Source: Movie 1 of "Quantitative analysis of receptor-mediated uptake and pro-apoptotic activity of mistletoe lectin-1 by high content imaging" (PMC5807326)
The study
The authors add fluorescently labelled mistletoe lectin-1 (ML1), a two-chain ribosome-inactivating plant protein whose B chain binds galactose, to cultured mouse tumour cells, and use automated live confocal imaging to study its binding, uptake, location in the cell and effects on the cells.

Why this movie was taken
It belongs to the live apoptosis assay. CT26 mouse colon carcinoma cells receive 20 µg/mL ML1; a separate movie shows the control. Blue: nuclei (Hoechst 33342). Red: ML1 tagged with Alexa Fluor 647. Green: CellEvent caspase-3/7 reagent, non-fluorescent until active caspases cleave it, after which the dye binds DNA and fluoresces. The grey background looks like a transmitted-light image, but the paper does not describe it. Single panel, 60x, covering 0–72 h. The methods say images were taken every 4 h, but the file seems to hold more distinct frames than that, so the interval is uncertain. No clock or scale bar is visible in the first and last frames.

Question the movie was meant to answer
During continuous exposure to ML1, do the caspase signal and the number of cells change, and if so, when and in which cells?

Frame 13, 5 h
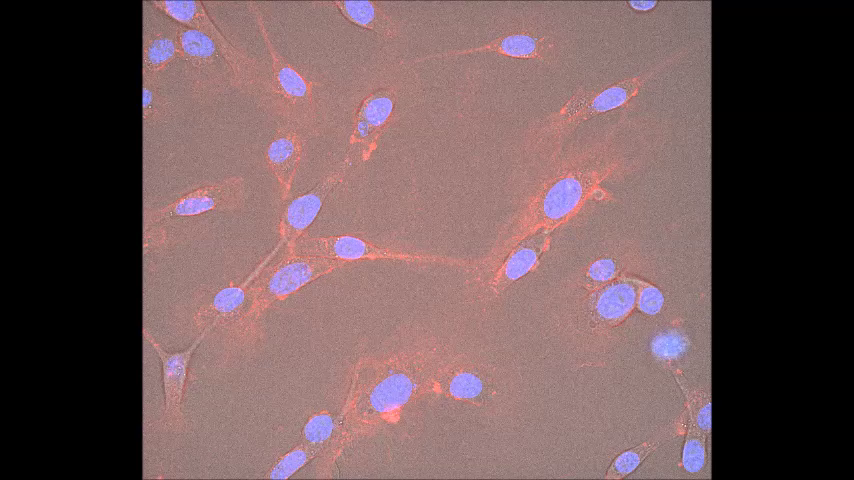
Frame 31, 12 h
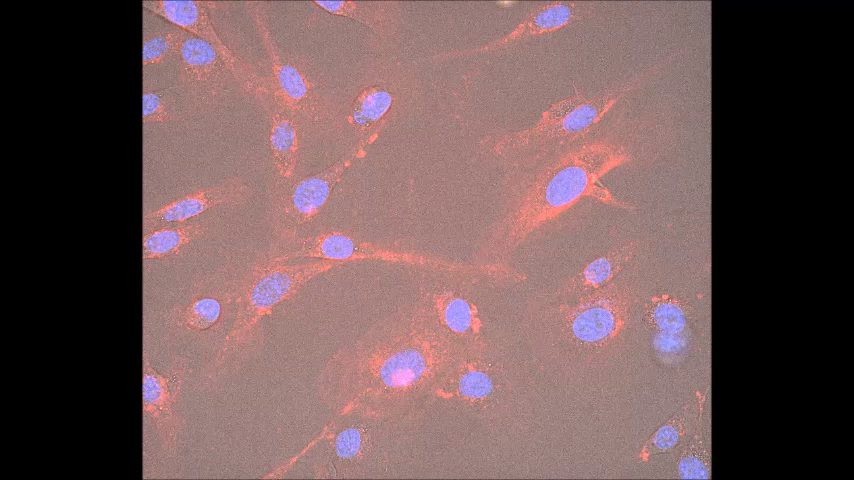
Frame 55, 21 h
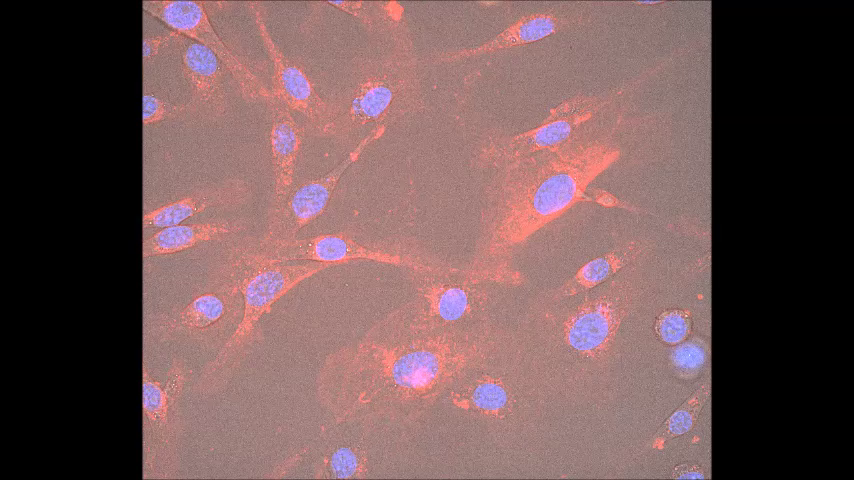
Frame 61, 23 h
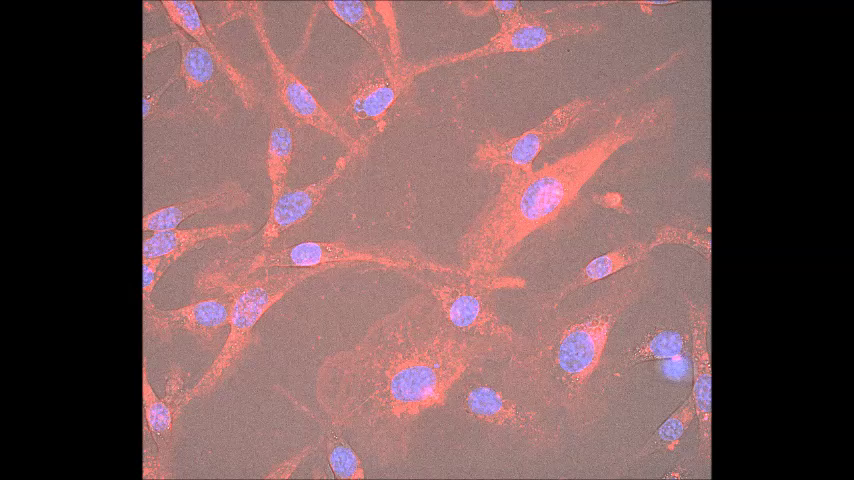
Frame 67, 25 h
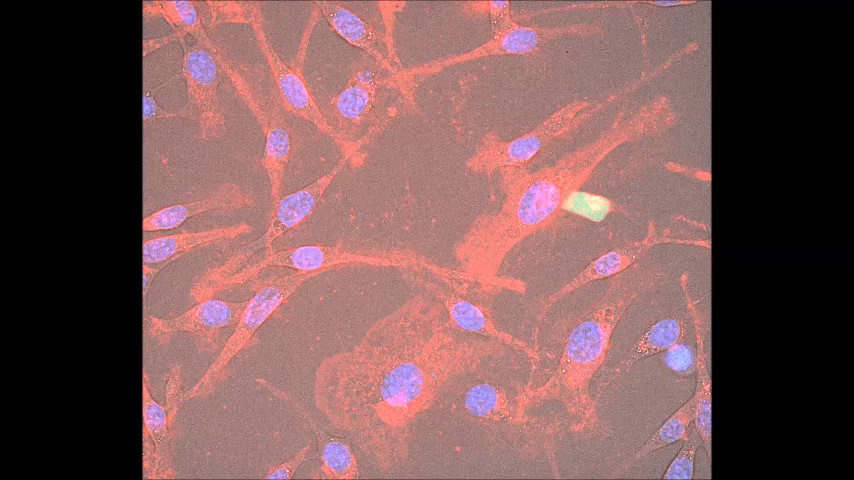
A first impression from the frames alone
A process-derived, apparently anucleate fragment turns caspase-positive soon after detaching, while its parent outlives most of the field. Seen: a thin tethered process with a small bulb is attached to the bright cell from about 8 to 21 h. It is detached and compact at 23 h, carries strong caspase-3/7 signal with no distinct nucleus at 25 h, and is a granular remnant at 28 h. The parent nucleus stays intact and caspase-negative to 72 h. Inference: the cytoplasmic fragment may hold the apoptotic machinery but be unable to replace short-lived survival proteins, so it reaches the threshold far earlier than its nucleated parent. If so, detachment rather than lectin dose set the timing. The discontinuity between 21 and 23 h and the similar isolated bodies in the control limit this to a hypothesis.

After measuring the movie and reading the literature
Some nucleus-free fragments activate caspases before whole cells
In one field of tumour cells given mistletoe lectin, three pieces of cytoplasm without a visible nucleus switched on a cell-death signal before any attached cell with a nucleus did, but whether the lectin or the missing nucleus is the cause was not tested.

Three pieces of cytoplasm without a visible nucleus turned caspase-positive before any attached nucleated cell in this field. Several tests that the causal claim needs cannot be made here: there is no caspase inhibitor, no z-stack, no traced untreated fragment and no full count of fragments at risk.

The first piece is a ring-shaped bulb on a looped tether that touches a lectin-rich cell through frame 60. In frame 61 it stands apart. In frame 67 it is a swollen green slab with the same place, tail and granule. One image later most green is gone. It shows no DNA: its blue/green ratio is 0.65, like free blebs, with no excess-blue pixel, whereas nucleated dying cells show a clear excess and keep a bright nucleus. The adjacent nucleus never turns green.

Two more bodies repeat this. Granular, nucleus-free patches visible from at least frames 37 and 13 turn green at frames 85 and 91 and fade, while the cells beside them stay negative for 14-15 more images. The first nucleated cell follows at frame 115. Against this order: a Hoechst-bright body already greenish at frame 1 crosses threshold at frame 73, and chance gives 0.015 or 0.13 depending on which bodies count as independent. At least one other nucleus-free piece stayed negative.

The given hours are wrong. The supplement describes 15-minute and then three-hour steps, Fig 7C agrees, and motion jumps at frame 61, one image later than expected. The tethered phase lasted about two to five hours, not thirteen. The fragments fired at about 8-11, 17-20 and 20-23 h and the first nucleated cell at about 32-35 h, where the paper's curve begins to rise.

That nucleus-free fragments shed on a tether can die by apoptosis is known from blebbisomes. Being earlier than nucleated cells under a ribosome-inactivating lectin was not found in print, but rests on three bodies in one field.

The cause is untested. The lectin should stop translation in whole cells too, so the missing nucleus does not by itself explain the difference. Detachment as timer fails for the two fragments that lay beside cells for many images. Untreated cells also show DNA-free green components, 13 of 19, though the first three carry DNA and none can be traced; the lectin may be irrelevant. Which cell made the first fragment is also open, because a second nucleus left that spot early.

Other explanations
1. Debris or a small cell landing there: against, same position and features before and after, visible in earlier images. About 0.08.
2. Nucleus outside the focal plane: for, single plane and no z-stack; against, no excess blue in 3 of 3 and rapid fading. About 0.07.
3. A caspase-positive lobe of a living neighbour: for, fragments 2 and 3 touch neighbours; against, neighbours stay negative about 42 h. About 0.12 for fragment 3.
4. Non-caspase cleavage or dye binding without caspase: the authors admit nonspecific proteases can cleave the reagent (for 4T1-Res); there is no inhibitor control. Ballooning and blebbing favour real death. About 0.15.
5. Chance order: this depends on how bodies are counted. With 7 DNA-free bodies judged independent and 18 nucleated, p is about 0.015; taking all components of a check as independent (21 DNA-free, 19 nucleated, without the pre-existing body) it is about 0.13. Post hoc, one field, so chance is not excluded.
6. Higher lectin dose per volume in small fragments: not separable.

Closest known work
PMC11906356 (opened at relevant passages), blebbisomes, Nat Cell Biol 2025: nucleus-free, organelle-rich 5-20 um bodies left in one retraction event, joined by a membrane nanotube until it is cut, and able to go through apoptosis (more death with staurosporine or the caspase-3 activator raptinal). Same: tethered release, no nucleus, independent death. Left as new: 3 such bodies turning caspase-positive before nucleated cells in one field under a ribosome-inactivating lectin; in the passages read there is no such toxin and no comparison of death time with whole cells.
PMC12783235 and PMC7589436 (abstracts only): platelets, anucleate, life timed by mitochondrial apoptosis and BCL-XL.
PMC12376581 (abstract only): tumour cells shed nucleus-free fragments under shear.
From memory, untested and not found in searches 28, 33, 37: 1990s reports of apoptosis in enucleated cytoplasts (Jacobson 1994; Schulze-Osthoff 1994).

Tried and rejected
Repeated or spliced frames as cause: frames are held, not blended, and the break at frame 60/61 is a sampling change. Hidden nucleus: blue/green and persistence tests, both positive on nucleated dying cells. Rule that every fragment dies early: rejected; a nucleus-free spindle at the right (frames 127-151, a similar one at 188) and a red rod at the right edge stay negative, although the rod at times belongs to a nucleated cell. Fragments at risk were not counted systematically, so no rate is claimed. Lectin specificity: not shown, since the control has DNA-free green components. 4T1-Res movies: too confluent.

